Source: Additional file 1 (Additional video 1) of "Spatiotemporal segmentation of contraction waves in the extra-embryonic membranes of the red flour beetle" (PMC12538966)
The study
The authors film live embryos of the red flour beetle Tribolium castaneum by light-sheet fluorescence microscopy and develop image analysis to measure tissue movement in the extra-embryonic membranes. These are the serosa, which envelops the embryo proper and the yolk, and the amnion, which covers the embryo proper ventrally.

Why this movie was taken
It shows the raw nuclear-label recording, before any motion analysis, of one untreated embryo in late development. Nuclei (greyscale) are marked by an mRuby2-labelled anti-H2A/H2B nanobody under an alpha-tubulin promoter, in both the membranes and the embryo proper. Four views 90° apart were fused into one volume (the text indicates dataset DS0001, deconvolved). The panels are depth-adjusted maximum intensity projections of the same embryo, left to right: ventral, left lateral, dorsal, right lateral. One frame every 3 min, 100 frames, about 5 h; the clock reads hours:minutes, 00:00 to 04:57. Scale bar 100 µm.

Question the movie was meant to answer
How do the extra-embryonic membranes move and change during late embryonic development, where and when?

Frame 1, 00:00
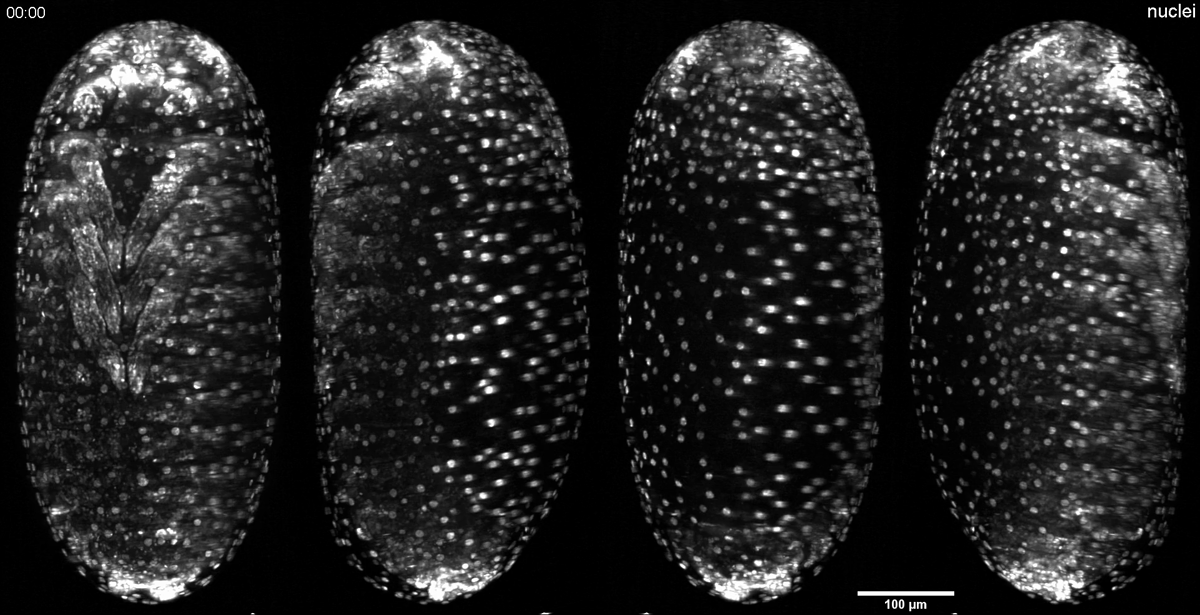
Two thin epithelia still enclose this embryo, which appears to be at a late stage, before dorsal closure. The serosa, a squamous sheet, wraps the embryo and yolk, while the amnion covers the embryo's ventral face. In earlier work on Tribolium the two lie pressed together as a bilayer: the amnion opens first, in an anterior-ventral cap, the serosa follows within minutes, and the contracting serosa then drives withdrawal over the embryo (PMC4786423). The serosa gathers dorsally into a compact dorsal organ that sinks into the yolk, and the flanks follow to close the back. The nanobody binds histones H2A/H2B, so each membrane cell can be followed by its nucleus, and the recording asks when and where these sheets move.

At 00:00 the serosa appears intact and spread out. Its large nuclei cover the lateral and dorsal sides, already more crowded behind the head than over the trunk yolk, and flattened nuclei in profile line the whole egg outline. Over the dorsal trunk they lie on dark yolk with no dense embryonic tissue beneath, so the back is still open. Ventrally, scattered nuclei overlie the embryo and the gap between its legs, which fits an unruptured covering, although nuclei alone cannot separate amnion from serosa here. Beneath, the head appendages and paired legs, converging on the midline, are already well formed, and packed small nuclei mark the flanks. The streaked doublets on some serosal nuclei are probably optical or fusion blur, not divisions.

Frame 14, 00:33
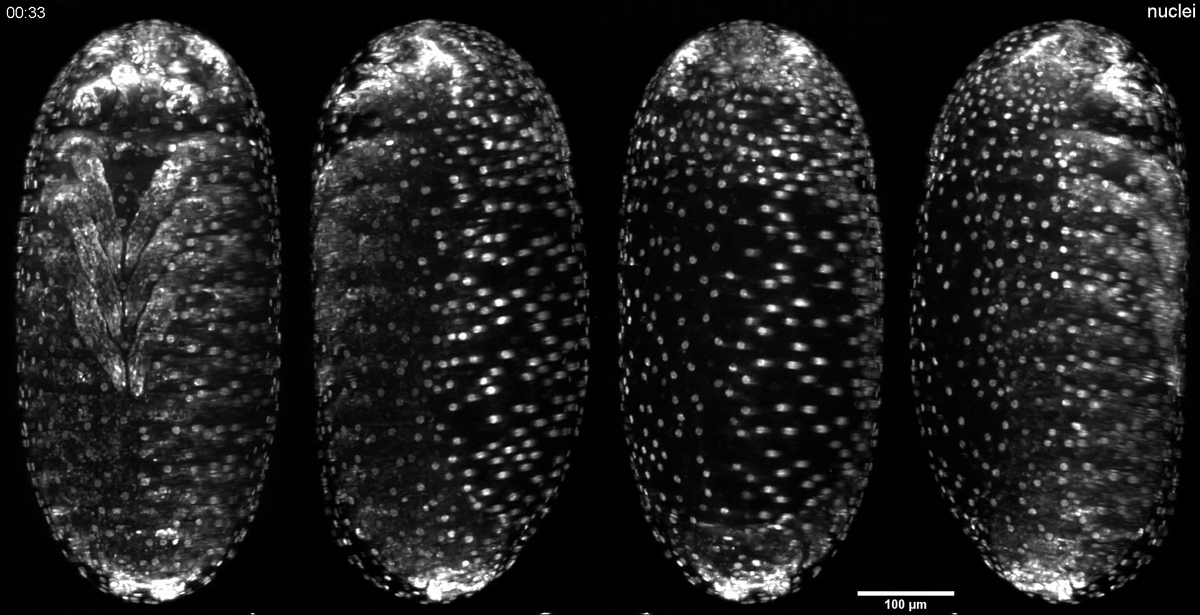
The membranes are still in their holding phase, with no visible sign of rupture or withdrawal over these 33 minutes. Serosal nuclei on the flanks and over the dorsal yolk keep their neighbours and spacing, drifting by at most a few micrometres without a clear common direction, and flattened nuclei still line the egg outline all round. Ventrally, no cleared window or crowded edge of membrane nuclei opens over the head or legs, the leg pairs hold their arrangement, and the back remains open.

Many paired streaks persist without separating into daughter nuclei, which supports the earlier reading of blur rather than division; in other work, serosal cells are polyploid and non-dividing. Such stable spacing argues against large-scale serosal contraction having begun. Tension or weakening of the ventral membranes could already be building, but a nuclear label would not reveal it until cells move.

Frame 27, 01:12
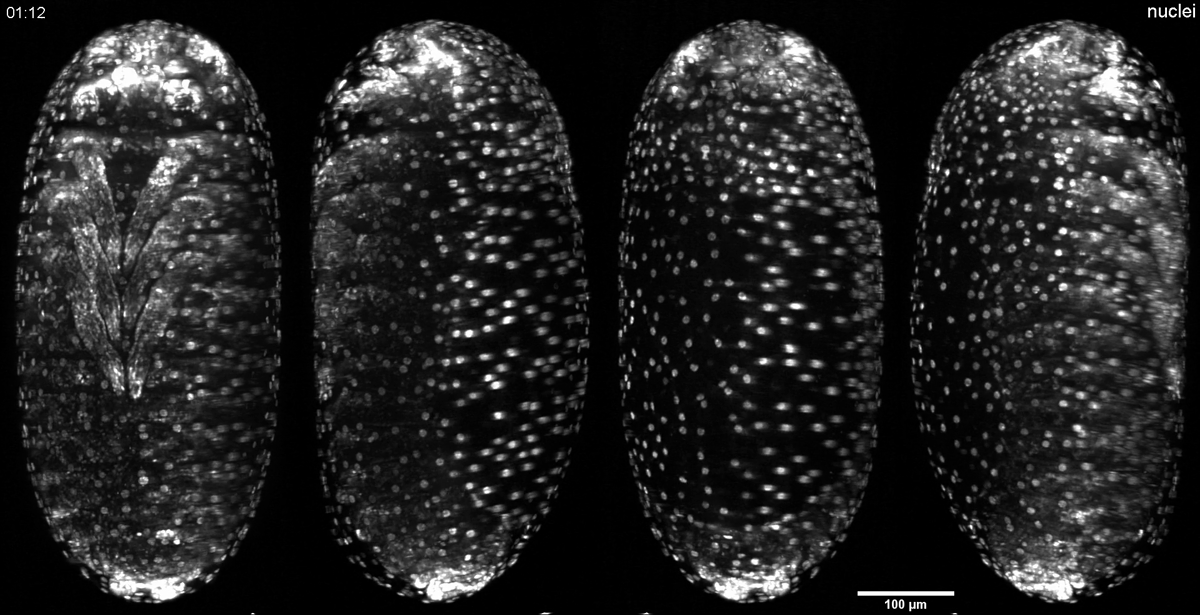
The membranes remain closed, but the dorsal serosa just behind the head begins to creep over the yolk, the first sign that the holding phase may be ending. From 00:33 to 01:12 nuclei there slide toward the posterior by roughly 10 µm, mostly less than 1 µm per frame, while those over the mid-trunk yolk hardly move, so the anterior dorsal sheet is not simply drifting with the whole egg.

The head-side sheet was more crowded than the trunk sheet from the start. That boundary now shifts backward with the cells rather than forming anew. The back keeps its smooth convex profile in both flank views, so the sheet is sliding and compressing in its own plane, not folding.

Rising serosal tension could draw this part of the sheet backward. Yolk or head tissue moving beneath it could carry it along instead, and nuclei alone cannot tell pulling from being carried. On the ventral side, the cleft between head and thorax sharpens, perhaps as the embryo adjusts its posture.

Membrane nuclei still overlie the legs and the gap between them, with no retreating edge, so there is no sign of rupture and the back remains open.

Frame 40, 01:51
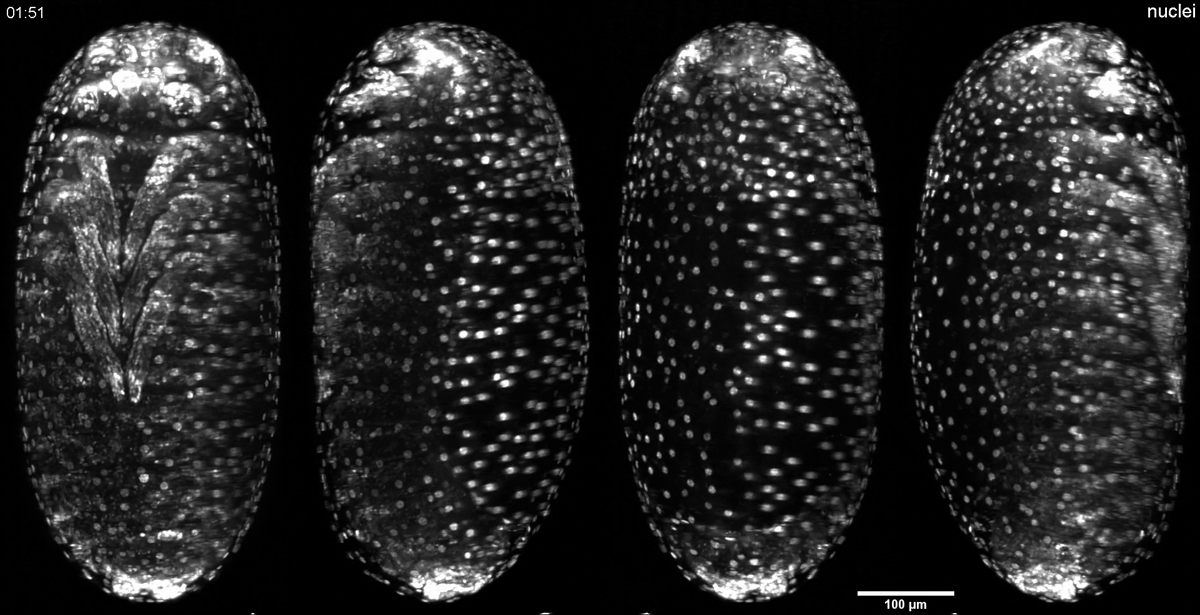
The membranes make their first coordinated pulse, so the quiet phase is over although they stay closed. Between about 01:15 and 01:24 the sheet over both flanks and the dorsal trunk slides toward the posterior by roughly 5 µm, up to about 7 µm in one 3-minute step, after more than an hour with almost no trunk movement. The right flank leads the left by about a frame. The posterior pole does not move, so the sheet is compressed toward the rear and the egg is not shifting as a whole. Over the next 20 minutes the flank cells creep back headward and slightly dorsally, recovering most of the displacement.

A brief contraction of the rear or ventral membrane, followed by relaxation or an opposing dorsal pull, would produce this there-and-back movement. Yolk flow or embryonic muscle could also push the sheet, and nuclei report only movement, not force.

Behind the head the crowded dorsal cells keep edging posteriorly by about 5–10 µm, which slowly shifts their boundary with the sparser trunk sheet. Small nuclei and haze there fit embryonic or amniotic tissue lying deeper. The back stays convex, without a fold.

Membrane nuclei still cross the head–thorax cleft and the legs ventrally, so there is no visible rupture, and trunk serosal cells keep their neighbours through the pulse.

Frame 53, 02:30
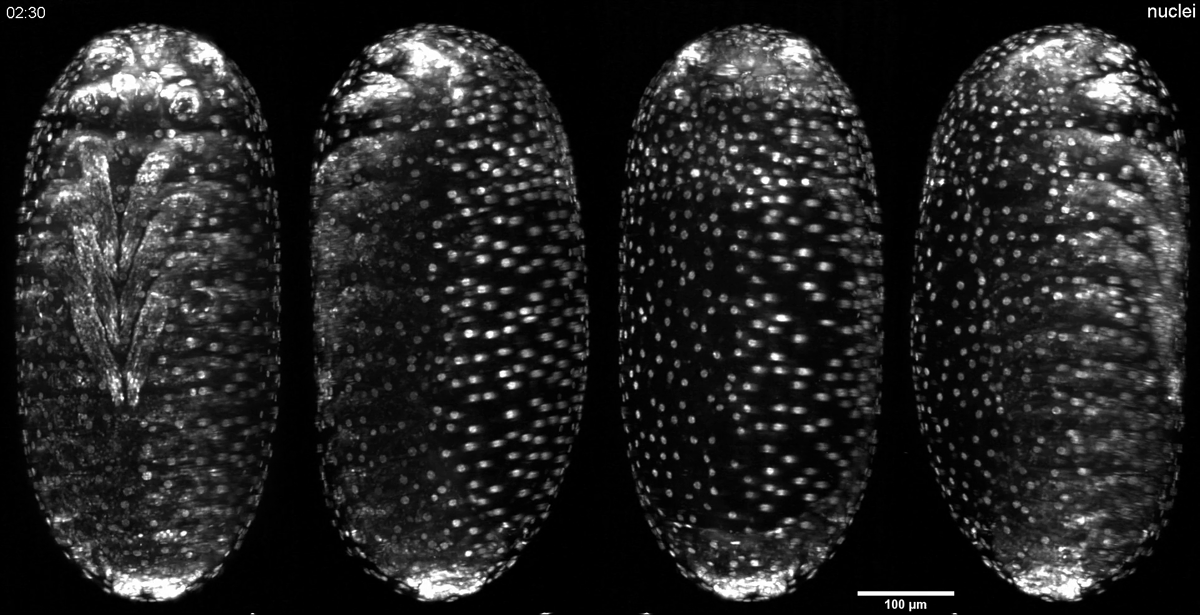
A second, stronger pulse sweeps the membranes, now with clear out-and-back phases, which points to rhythmic contraction rather than steady tightening. From about 02:03 to 02:15 serosal cells over the flanks move ventrally and posteriorly, on the left by about 10 µm ventrally and 5–9 µm posteriorly. The right flank starts about two frames before the left. From 02:15 to 02:27 the same cells return dorsally and headward and overshoot, ending about 5 µm dorsal of where they began.

The ventral and rear membrane probably contracts first and the dorsal serosa pulls back afterward, although elastic recoil or yolk flow could contribute to the return. The overshoot suggests that each cycle may leave the sheet slightly more dorsal.

Behind the head the crowded dorsal cells edge posteriorly by roughly 10 µm until about 02:18, mostly during the pulse, then slip back slightly. Their boundary with the sparser trunk sheet stays distinct, while the back keeps a smooth convex profile.

The flank cells keep their neighbours through the cycle, so the sheet shears and compresses without cells rearranging. Ventrally, nuclei still span the head–thorax cleft and legs, with no opening or retreating edge, so rupture remains undetected.

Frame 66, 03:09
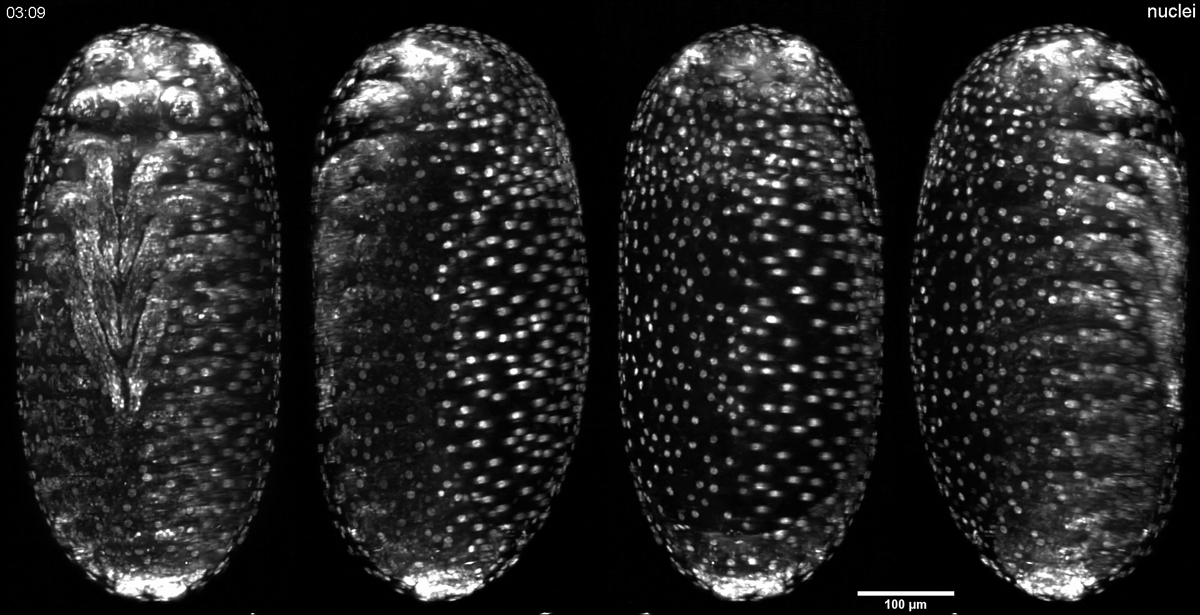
The membranes pulse a third time and again return, so the closed sheet is active rather than in balance. From about 02:36 to 02:48 serosal cells on the flanks move posteriorly and ventrally by roughly 5–10 µm, with the right flank starting first. From 02:48 to 03:00 they move back headward and dorsally, by up to about 12 µm on the left. Only about 33 minutes separate this onset from the previous one, against nearly 50 between the first two, so the rhythm appears to be quickening.

The return exceeds the outward movement, and left flank cells lie roughly 10 µm farther dorsal by 03:09 than at 02:30 in the lateral view. Repeated cycles may therefore ratchet the serosa toward the back, where it later gathers in other Tribolium embryos, although widening or rotation of the yolk mass could add to the shift.

Behind the head the crowded dorsal cells advance a few micrometres with the pulse and then hold, so the net change there is small.

Ventrally, the head appendages change arrangement slightly against the nearly fixed legs, probably small postural adjustments by the embryo. Membrane nuclei still overlie the legs and head–thorax cleft, with no retreating edge, so rupture remains undetected and the back stays open.

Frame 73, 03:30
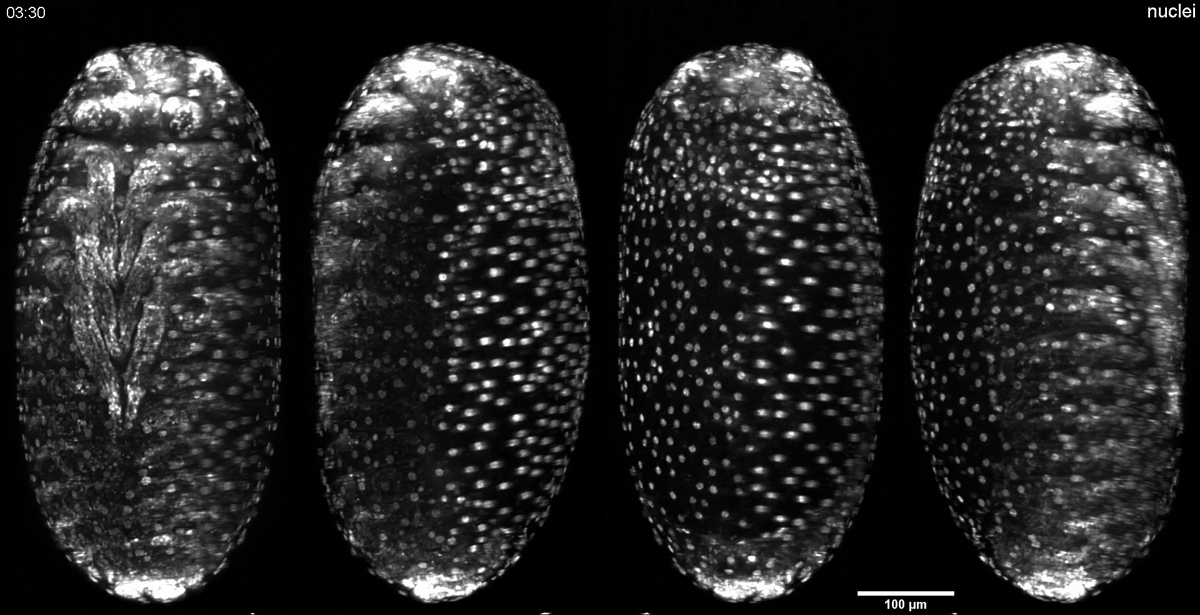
A fourth and larger pulse runs through the membranes, and as it swings back the anterior end of the sheet is suddenly drawn in. From 03:09 to 03:18 flank cells slide posteriorly and ventrally by up to about 12 µm in one step, the right side leading. From 03:18 they return dorsally. During this return, between 03:24 and 03:27, the membrane outline at the head end drops back about 17 µm in one frame, with only a few micrometres more by 03:30.

The embryo follows less: the head appendages shift back by about 10 µm and the legs by about 4 µm, while the posterior pole hardly moves. The space between membrane and head narrows, and the back behind the head flattens into a slope, so the membranes are tightening over the embryo.

Strong dorsal contraction of the serosa could pull the head inward this way. In embryos where the membranes contract without opening, the head is likewise displaced from the anterior pole (PMC4786423). Contraction of the embryo or loss of amniotic fluid could look similar.

Flattened nuclei still line the head, and membrane nuclei still overlie the legs and head–thorax cleft. An early opening confined to the amnion, or a small leak, cannot be excluded, but no retreating edge is visible.

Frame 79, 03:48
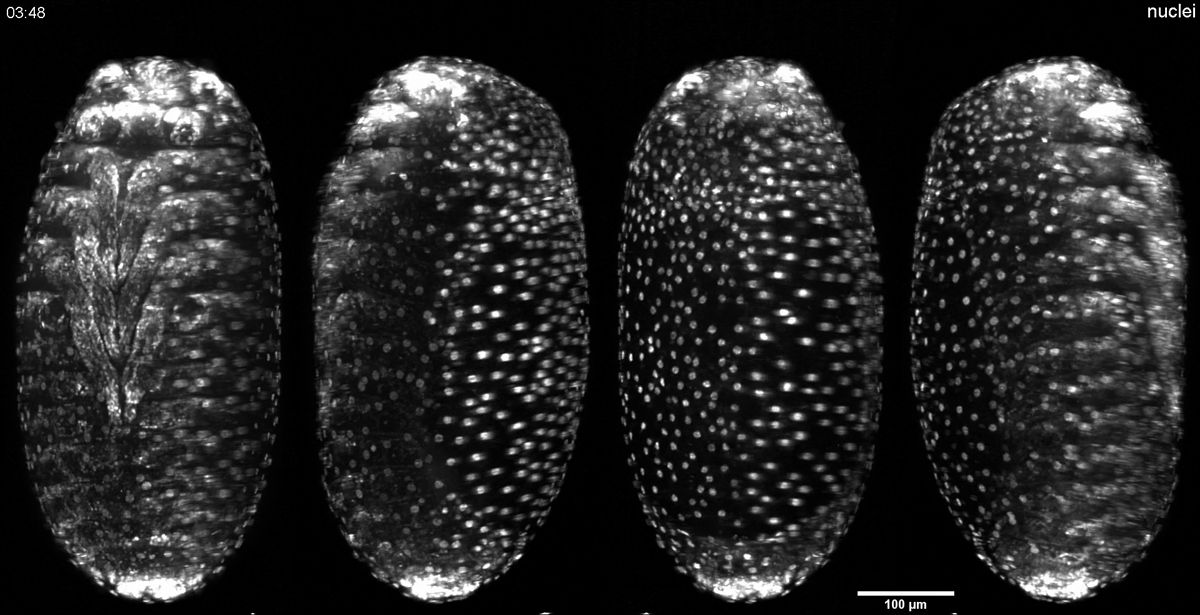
A fifth pulse tightens the membranes further over the head, and they now lie close against the embryo, but a rupture is not yet clear. From 03:36 to 03:45 flank cells again slide posteriorly, with a ventral component on each side, and the right flank leads. The dorsal sheet behind the head is carried back with them, by roughly 6–7 µm per frame in the last two steps to 03:48. The flanks begin to swing back dorsally on the right by then. The head end creeps back about 7 µm between 03:30 and 03:45 and another 6 µm by 03:48.

Until 03:45 flattened nuclei stand off from the ventral head and bridge the head–thorax cleft. At 03:48 that gap has collapsed: the outline is notched at the cleft, and few separate nuclei remain over the mouthparts, while nuclei still line the upper head and cover the thorax and legs.

The tightened membrane being pressed into the cleft would explain this, and a local opening of the amnion, which precedes the serosa in other work (PMC4786423), would too. A full opening should let the compressed embryo relax, yet the head stays drawn in and does not spring forward. Movement while the views were recorded may also hide some nuclei.

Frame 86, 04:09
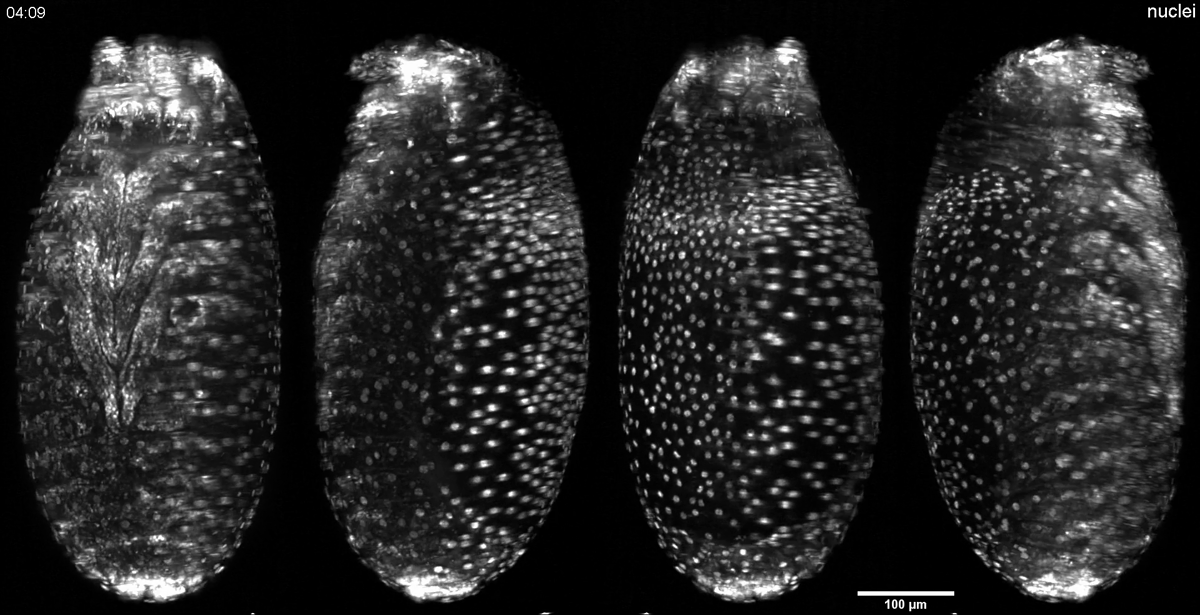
The serosa opens over the head and springs back toward the dorsal side, probably as tension stored during the repeated pulses is released. From 03:48 to 04:00 the flanks relax dorsally by about 5–8 µm, and the crowded dorsal cells behind the head creep back about 6 µm. A sixth pull starts at 04:00, and in the step to 04:06 the dorsal sheet slides posteriorly by 5–8 µm as far back as the rear trunk. At 04:06 a small knob of tissue pushes out at the ventral front of the head, probably through the first clear opening. By 04:09 the head juts about 25 µm forward and stands largely bare above a narrowed neck, as if squeezed out through a tightening rim.

Opening during a pull, rather than between pulls, suggests that the contraction itself helps to tear the membranes, although weakening at the site cannot be seen.

On the right flank the serosal front has retreated roughly 100 µm, and its nuclei pack into a transverse band across the back. The left side still carries nuclei farther forward, so withdrawal may be asymmetric, although motion between sequentially recorded views could exaggerate this. The trunk sheet shifts back with the front, by about 10 µm behind the rim and less toward the rear, and the back remains unclosed.

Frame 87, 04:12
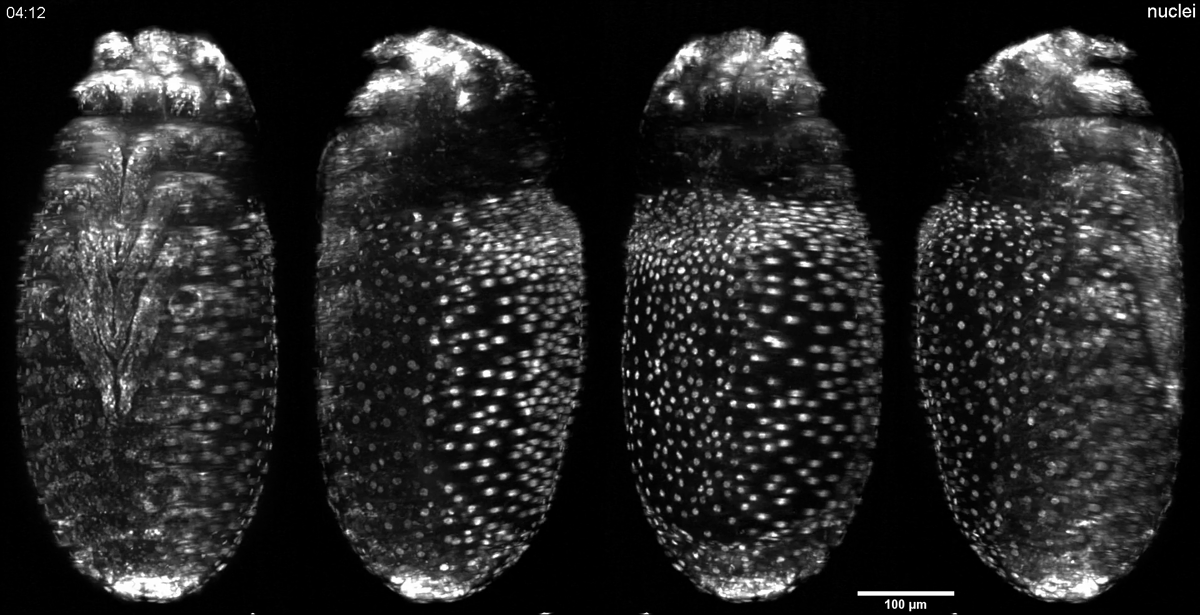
The serosa completes its fast recoil off the head and anterior thorax, and the embryo springs forward as the squeeze lifts. On the left, nuclei that still reached the head at 04:09 are gone; the front there has retreated roughly 100 µm in one frame, while the right front moved only about 20–30 µm farther. Both now meet in one transverse band of packed nuclei across the back. The asymmetry I noted was therefore a brief lag or a sequential-recording effect.

The narrowed neck has vanished, the head has broadened, and the front of the leg array has shifted about 25 µm headward, its rear tips about 10 µm. This elastic-looking rebound supports a tightening membrane having compressed the embryo.

The serosal edge forms a shoulder in the back profile, probably a contracting rim pressing on the yolk. Ahead of it, the dim, nucleus-poor back is probably yolk under thin amnion, so it remains unclosed. Behind it the backward movement fades with distance: dorsal cells near the rim move about 10 µm, those about two thirds of the way along hardly move, and those nearer the rear move headward by 3–4 µm. The sheet is therefore starting to converge from both ends, as expected if contraction acts throughout it and not only at the free edge.

